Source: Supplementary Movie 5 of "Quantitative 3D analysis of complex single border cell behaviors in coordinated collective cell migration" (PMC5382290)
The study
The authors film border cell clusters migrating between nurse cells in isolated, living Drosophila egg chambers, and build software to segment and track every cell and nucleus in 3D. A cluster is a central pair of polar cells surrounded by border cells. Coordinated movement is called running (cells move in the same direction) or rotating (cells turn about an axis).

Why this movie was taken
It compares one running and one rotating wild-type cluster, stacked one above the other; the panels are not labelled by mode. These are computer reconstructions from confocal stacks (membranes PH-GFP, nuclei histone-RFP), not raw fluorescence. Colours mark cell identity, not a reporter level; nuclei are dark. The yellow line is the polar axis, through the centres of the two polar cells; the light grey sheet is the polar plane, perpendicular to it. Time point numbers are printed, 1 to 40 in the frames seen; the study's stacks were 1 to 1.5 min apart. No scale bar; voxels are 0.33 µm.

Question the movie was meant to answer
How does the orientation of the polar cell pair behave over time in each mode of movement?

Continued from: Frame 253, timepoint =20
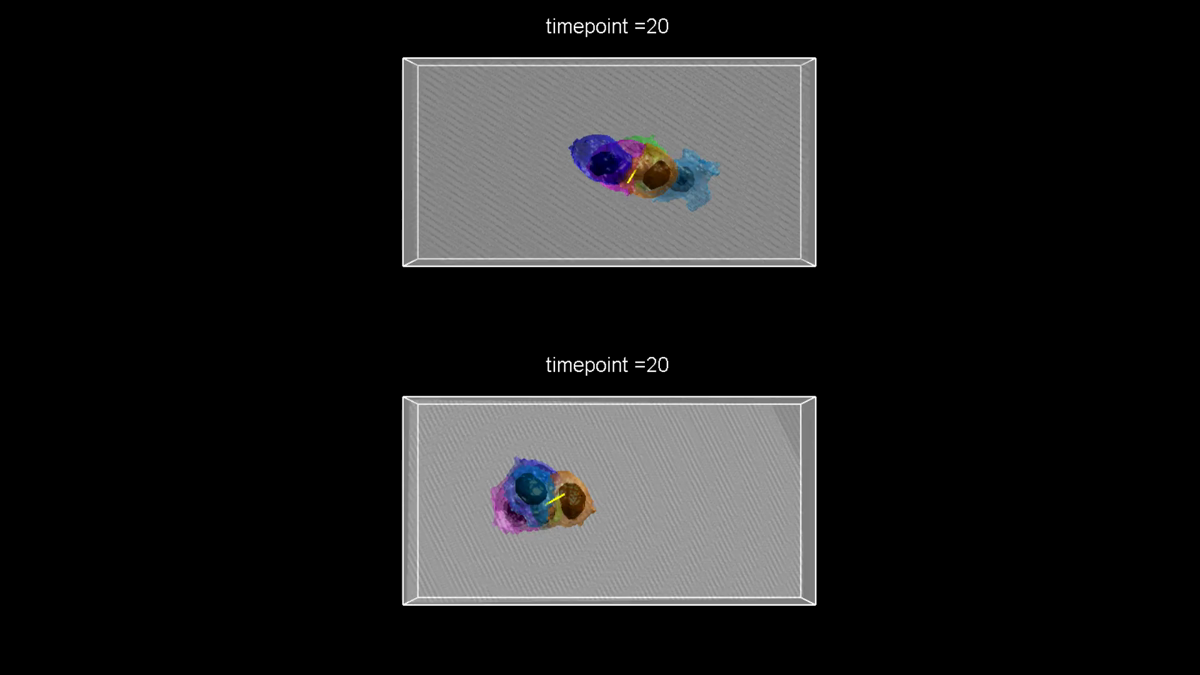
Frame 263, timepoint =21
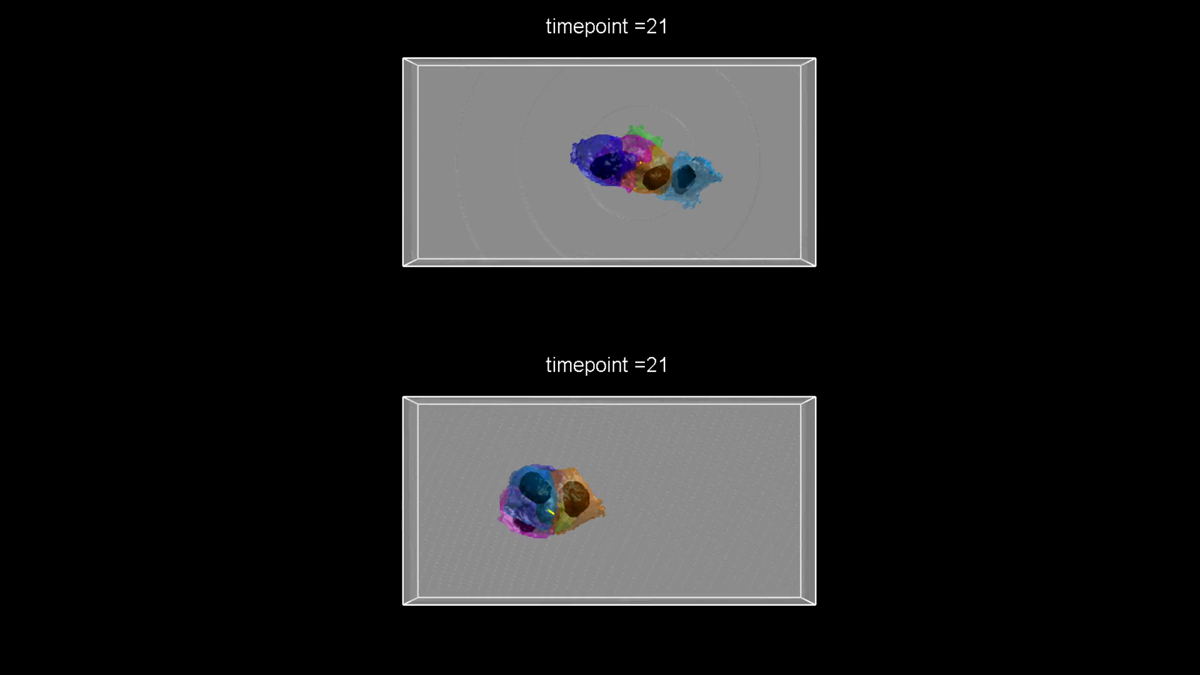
The lower cluster is now gaining ground as it turns, with its front cell drawing a broad flank into a tapered forward tip. That tip advances by nearly a tenth of cluster width while the front and near-face nuclei move only about 3%, so the cell probably protrudes faster than its body follows. The shell still shifts: the rear cell's nucleus slides forward and down, partly beneath a neighbour exposed on the near face, while the uppermost cell's spike disappears. The polar axis shortens to almost end-on and its slant reverses again, so this and the previous swing probably include much projected wobble. Only the near end of the axis can be seen, and its slight drop fits a tilt of about 10°, so it gives no evidence of core slip.

The upper cluster pauses briefly. Its leader turns a broad fork into a forward point, but its nucleus scarcely advances while the rear nucleus creeps closer. The far-side cell emerges further at the upper edge, through protrusion or slight roll. Its polar axis is almost exactly end-on, hence across the path, but cell order holds.

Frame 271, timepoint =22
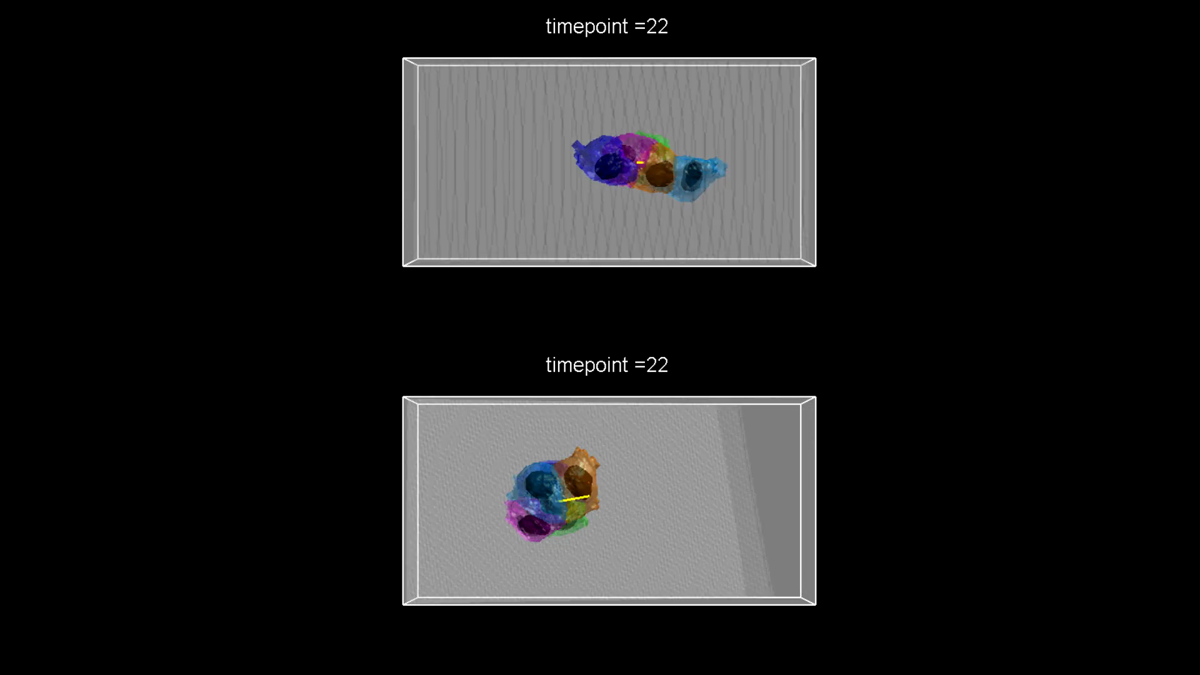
The lower cluster resumes a clear roll about its migration path, with its near face rising. The front cell's nucleus climbs by about a fifth of cluster width, the rear cell's nucleus comes fully onto the near face, and another cell emerges from beneath. The front cell loses its forward point and instead bears ragged projections, mostly upward. If these grip nurse cells, their traction would be sideways, favouring roll. The rear and near-face nuclei still gain nearly a tenth of cluster width while the front edge withdraws, so the body closes up behind it. The polar axis opens a little and its near end now points forward, but the fully facing polar plane shows that it remains close to end-on and still lies across the path. Its true tilt is probably about 10°, which the shell's roll can explain without slip of the polar pair.

The upper cluster runs again: its leader's nucleus advances about 5% of cluster length, the others only about 2%, behind a narrower tip. The far-side cell shrinks back, favouring a temporary protrusion over the slight roll I considered. The axis tilts only slightly from end-on.

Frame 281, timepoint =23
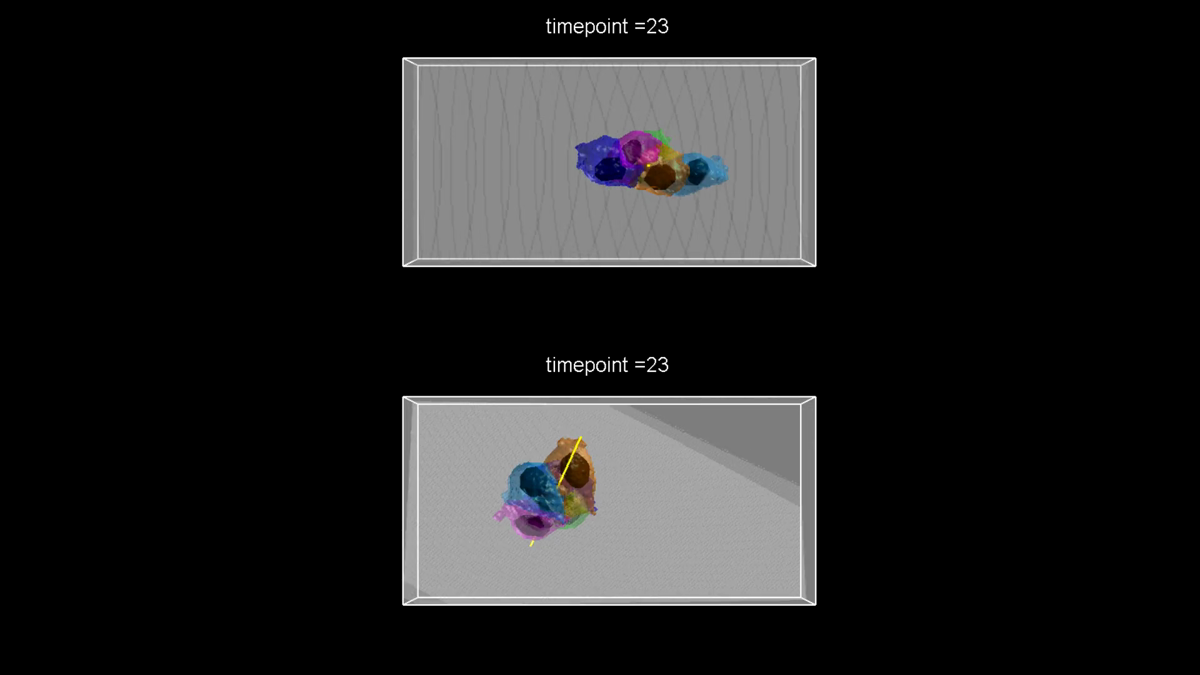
The lower cluster's turning continues in the shell, but only modestly. The front cell's nucleus climbs by about a tenth of cluster width and the near-face nucleus slips rearward, a turn of only about 8° between them, while the low cell's nucleus stays put. The polar axis swings by over 50° in the view, yet its broad, still largely facing polar plane shows that it leans steeply in depth, so a modest tilt probably accounts for much of this. The low cell now extends a rearward protrusion as the front edge withdraws slightly. Opposed pulling probably spreads the cluster and stalls its advance.

In the upper cluster, the leader's nucleus edges forward by about 3% of cluster length while the two nearest behind hardly advance, and the rear cell retracts its finger. One mid-cluster cell emerges onto the near face, suggesting local rearrangement or slight roll. The axis returns to almost exactly end-on, still without sustained turning.

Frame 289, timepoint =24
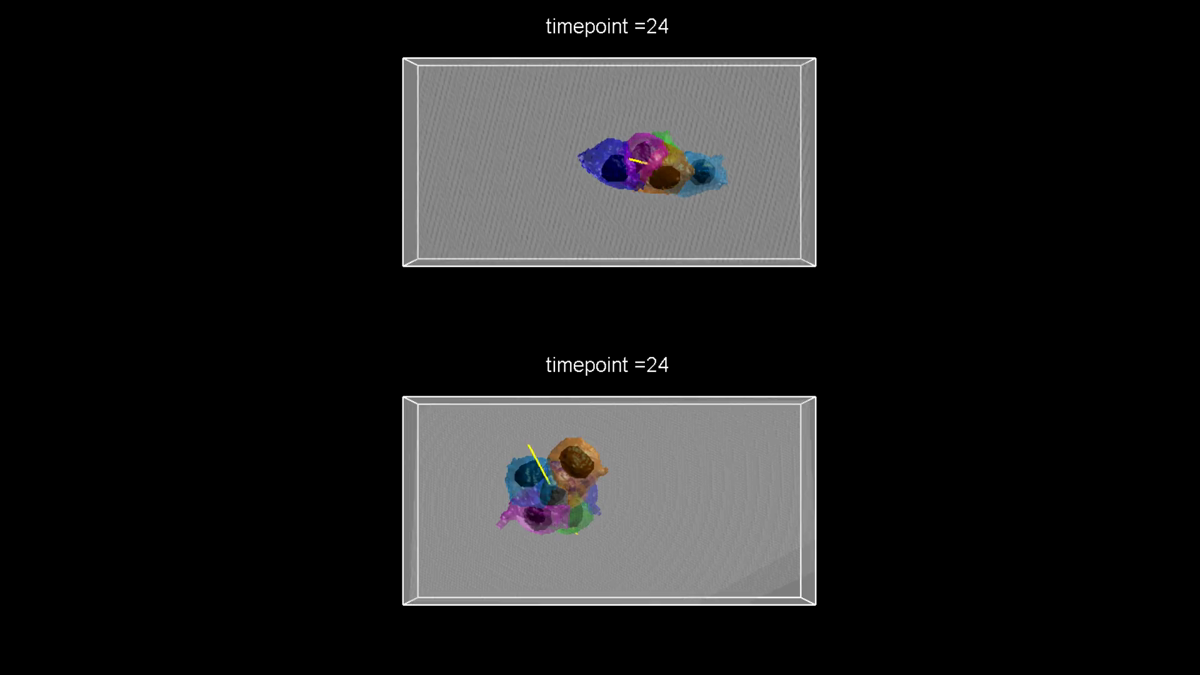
The lower cluster rolls another modest step, with its near face rising, and opens a gap in its shell. Its three nearest nuclei all climb by about 8% of cluster width while the top edge stays put, and the low-front cell's nucleus comes into view from beneath. The near-face cell draws in its lower flank as its nucleus parts from the front cell's, exposing a deeper nucleus where the polar axis enters, probably that of a polar cell. The axis swings by about 55° in the view, but the polar plane faces us even more fully, so much of this is probably a small tilt near end-on. The front cell trades its upper bumps for a short forward knob. The low cell keeps its rearward finger yet its nucleus edges forward, weakening my idea that this pull stalls the cluster.

The upper cluster runs on, its visible nuclei advancing about 2 to 5% of cluster length in order. The leader's edge draws back slightly and the rear cell tapers, so the body closes up. The axis opens only slightly from end-on, another wobble.

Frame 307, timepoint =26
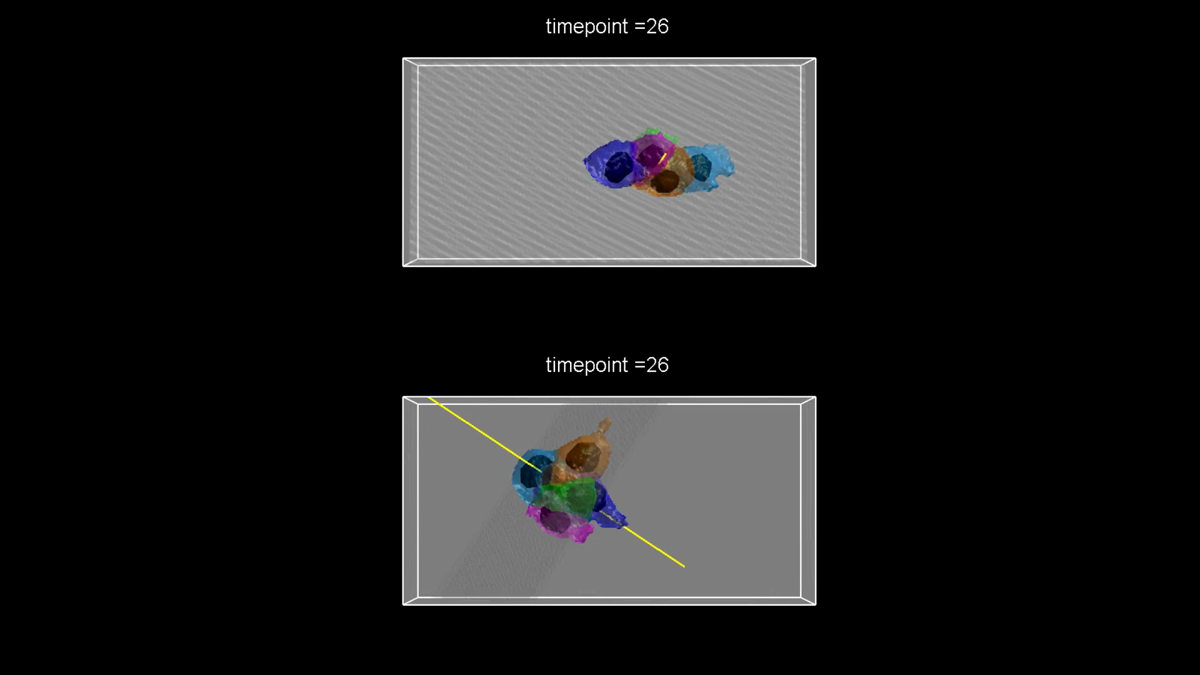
The lower cluster keeps rolling with its near face rising, and this time its polar axis truly reorients. The low-front cell's nucleus climbs by about 15% of cluster width as that cell spreads over the core, narrowing the gap, and the far-side cell emerges beneath the front with a pointed protrusion. The axis first steepens while tipping out of depth, as this roll predicts. It then swings about 35° toward the path, with the polar plane much nearer edge-on, so this is not mainly projection. The shell turns the same way in the view by only about 10°, so polar-cell slip probably adds the rest. The low cell withdraws its rear finger and its nucleus moves forward, while the front cell replaces its knob with a long upward finger; the cluster gains only about 5%.

The upper cluster advances unevenly: its leader's tip pushes out and its rear nucleus catches up, but its leader's nucleus makes no net gain. Its axis stays near end-on, and cell order holds.

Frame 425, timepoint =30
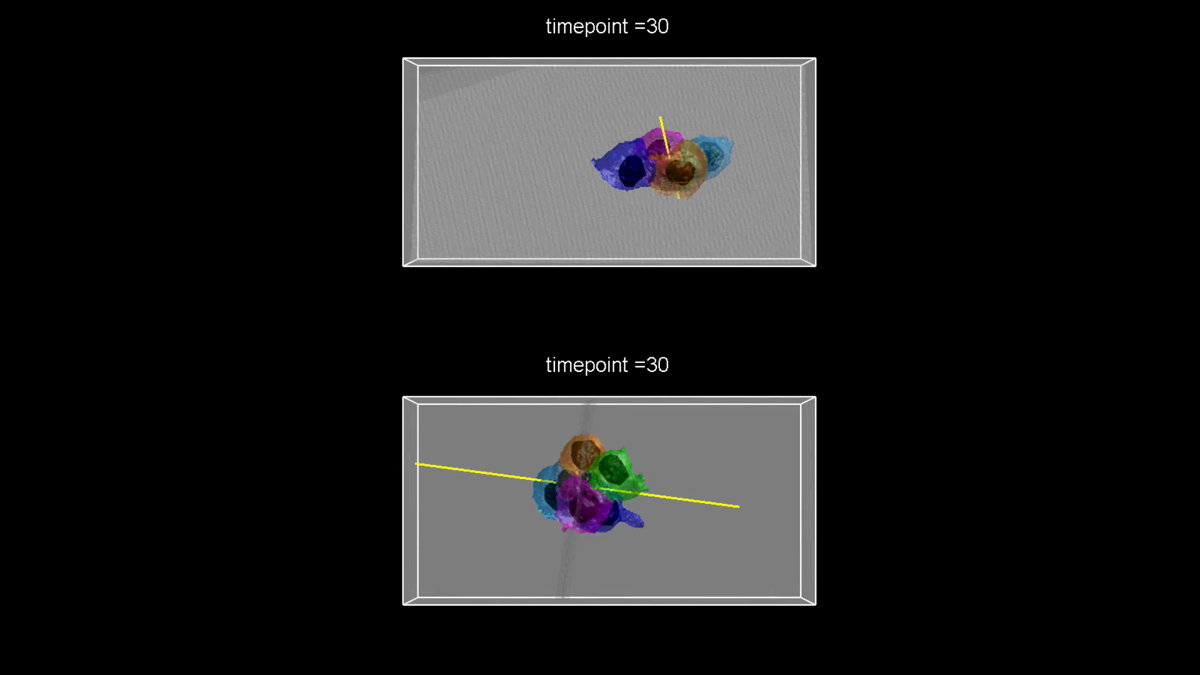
The lower cluster now turns as a coupled unit. Its polar axis swings the same way by about 25°, all of it in the view after timepoint 27, and comes almost into the viewing plane along the migration path, so projection explains little of it. The shell matches this: the rear cell descends, the low-front cell climbs to the front, and the upper cell falls relatively rearward. The low cell also climbs onto the near face and over the exposed core, so roll continues. E-cadherin contacts are probably transmitting the torque without the slip I inferred before. The upper cell withdraws its finger without stopping the turn, and the cluster advances about a sixth of its width.

The upper cluster's leading, middle and rear nuclei advance about 8 to 10% of its length in order, while the leader's tip gains nothing, so the body closes up. Its axis opens modestly from end-on and stays across the path; a slightly rising mid-cluster cell suggests minor roll. Captions at timepoint 29 confirm running above, rotating below.

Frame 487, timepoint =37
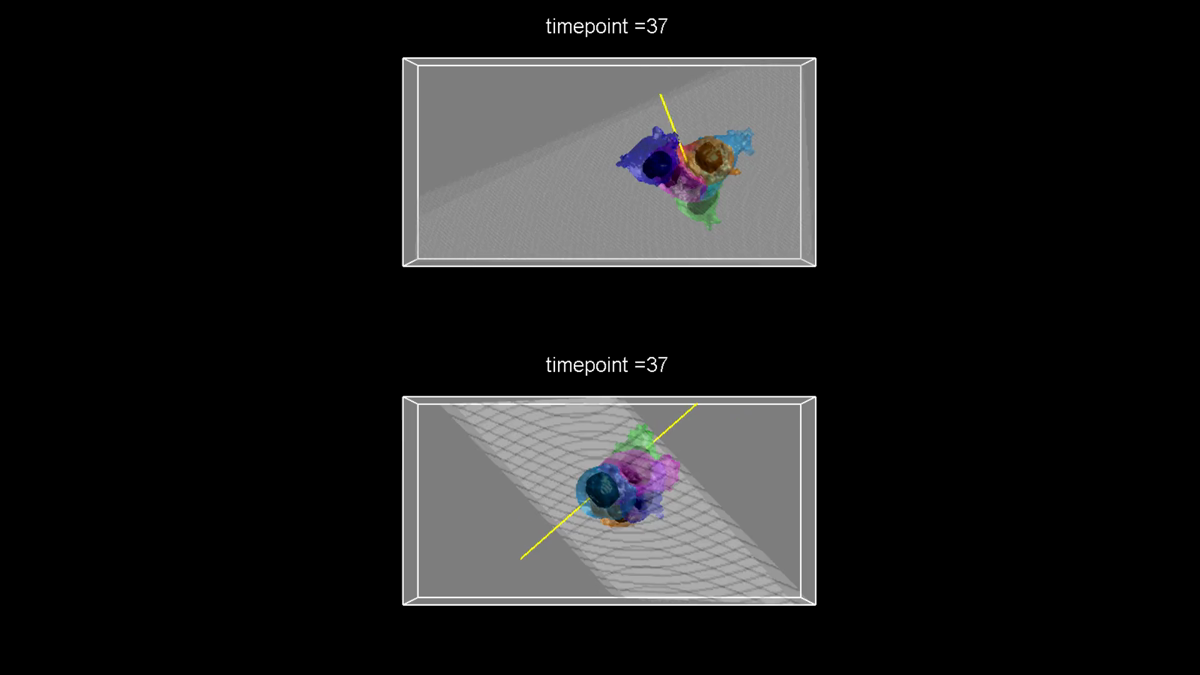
The lower cluster keeps rolling with its near face rising and turns in the view in the same sense as before, now while travelling about a third of its width. Its rear cell drops and then comes fully onto the near face, the near-face cell climbs toward the front, and the top cell sinks behind until only its edge shows below. The polar axis swings about 50° overall, despite a brief reversal at 33, and by 37 leans well out of the viewing plane, so core and shell are probably turning together. The front cell throws out a long sideways protrusion by 33 and shortens it by 35 without stopping the turn.

The upper cluster runs on by about 18% of its length with a partial roll: a hidden cell emerges below, protrusion first and nucleus by 34, as the near cell's nucleus rises and a mid-cluster cell passes from top to bottom. Yet its axis only rocks, roughly 15° to 40° from end-on, and stays across the path, so running tolerates more shell rearrangement than the "minor roll" I described.

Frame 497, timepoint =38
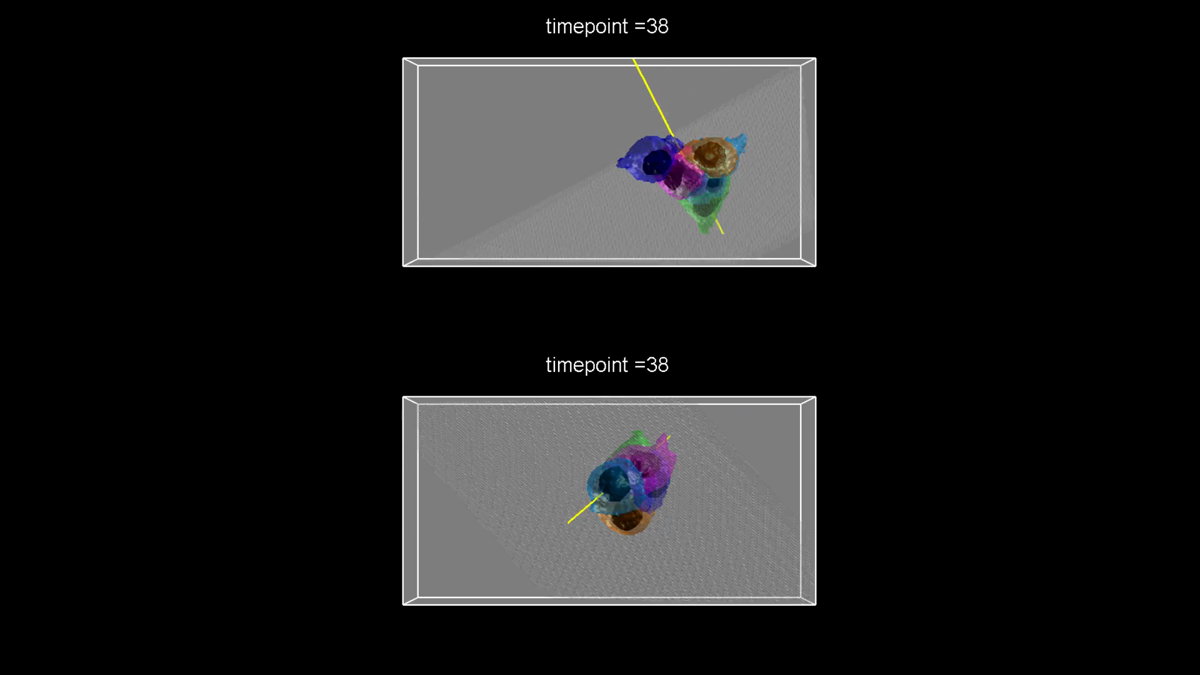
The lower cluster keeps rolling with its near face rising, and the roll now completes the passage of one cell around the back. The former top cell, which had sunk behind, comes into view below with its nucleus, while the cell at the top edge slips back behind its neighbours. The near-face and front nuclei gain about a tenth of cluster width and climb slightly. The front edge does not gain, so the body is closing up behind it. The polar axis keeps its slant but leans more steeply in depth. Rolling about the path alone should change that slant, so the cluster is probably also turning about a second direction, or the polar pair is slipping.

The upper cluster pauses in its advance while its leader gives way. The rear and near-face nuclei stay put, but the leader draws in its forward tip and its nucleus comes into view below the near-face cell, on the other flank from where its tip had pointed. The lowest cell sharpens to a point, probably remodelling a protrusion. The polar axis tips clearly away from end-on, still across the path. Since the leader swings across the front at the same time, partial roll of the shell may contribute to this tilt, along with polar-cell wobble.

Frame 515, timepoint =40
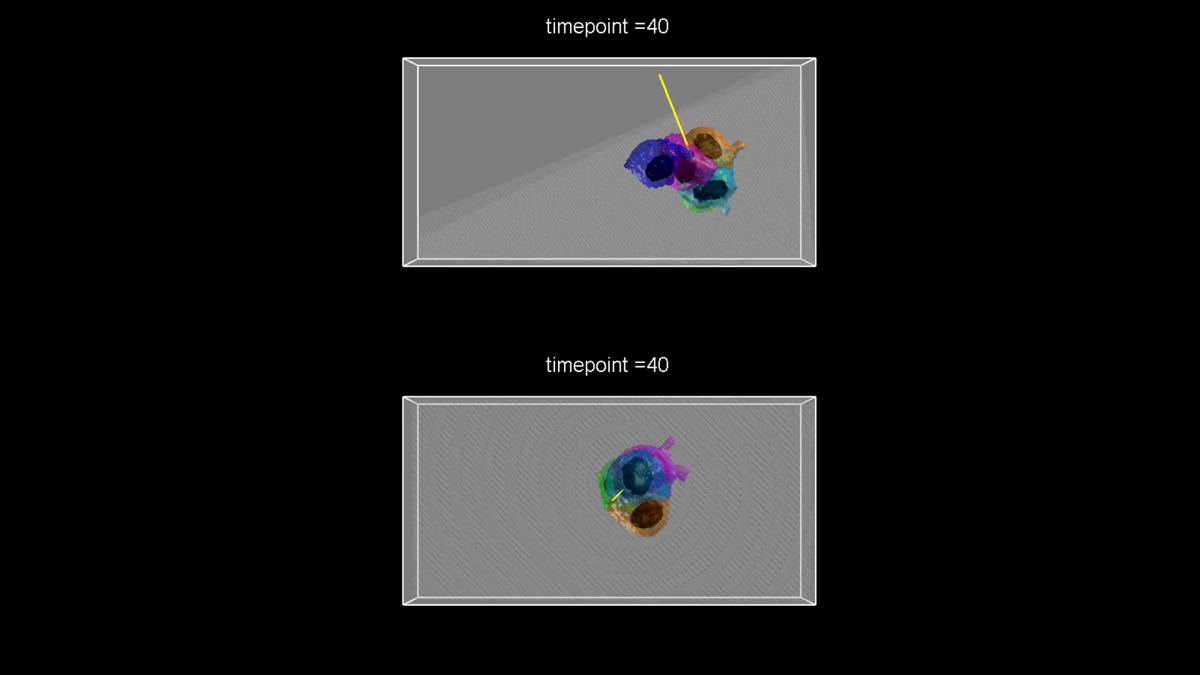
The lower cluster now tumbles forward, turning about a line that crosses its path. The two near-face nuclei move ahead by about a fifth of cluster width while the cluster's edges gain only about a tenth. The front cell's nucleus slips behind them and the cell that had peeked over the top reappears at the rear. The polar axis steepens and then comes almost end-on, as this tumble predicts for its rear-leaning near end. The second turning direction I proposed at 38 is therefore more likely than polar-cell slip, with torque probably passing through adhesive contacts. The front cell splits its tip into two prongs.

The upper cluster changes its leading edge through a partial roll at its front, mostly by 39. The original leader loses its forward tip and its body comes fully onto the near face at the lower flank, the former near-face cell climbs and sends out a forward finger in its place, and the pointed lower cell tucks behind the leader. The lead position is thus being taken over or shared rather than held, while the rear cell keeps its place; it shoots out and retracts a long finger without being drawn back. The polar axis swings about 25° in the view and mostly returns, still crossing the path. Running thus ends with wobble, whereas rotation repeatedly reorients the polar pair.

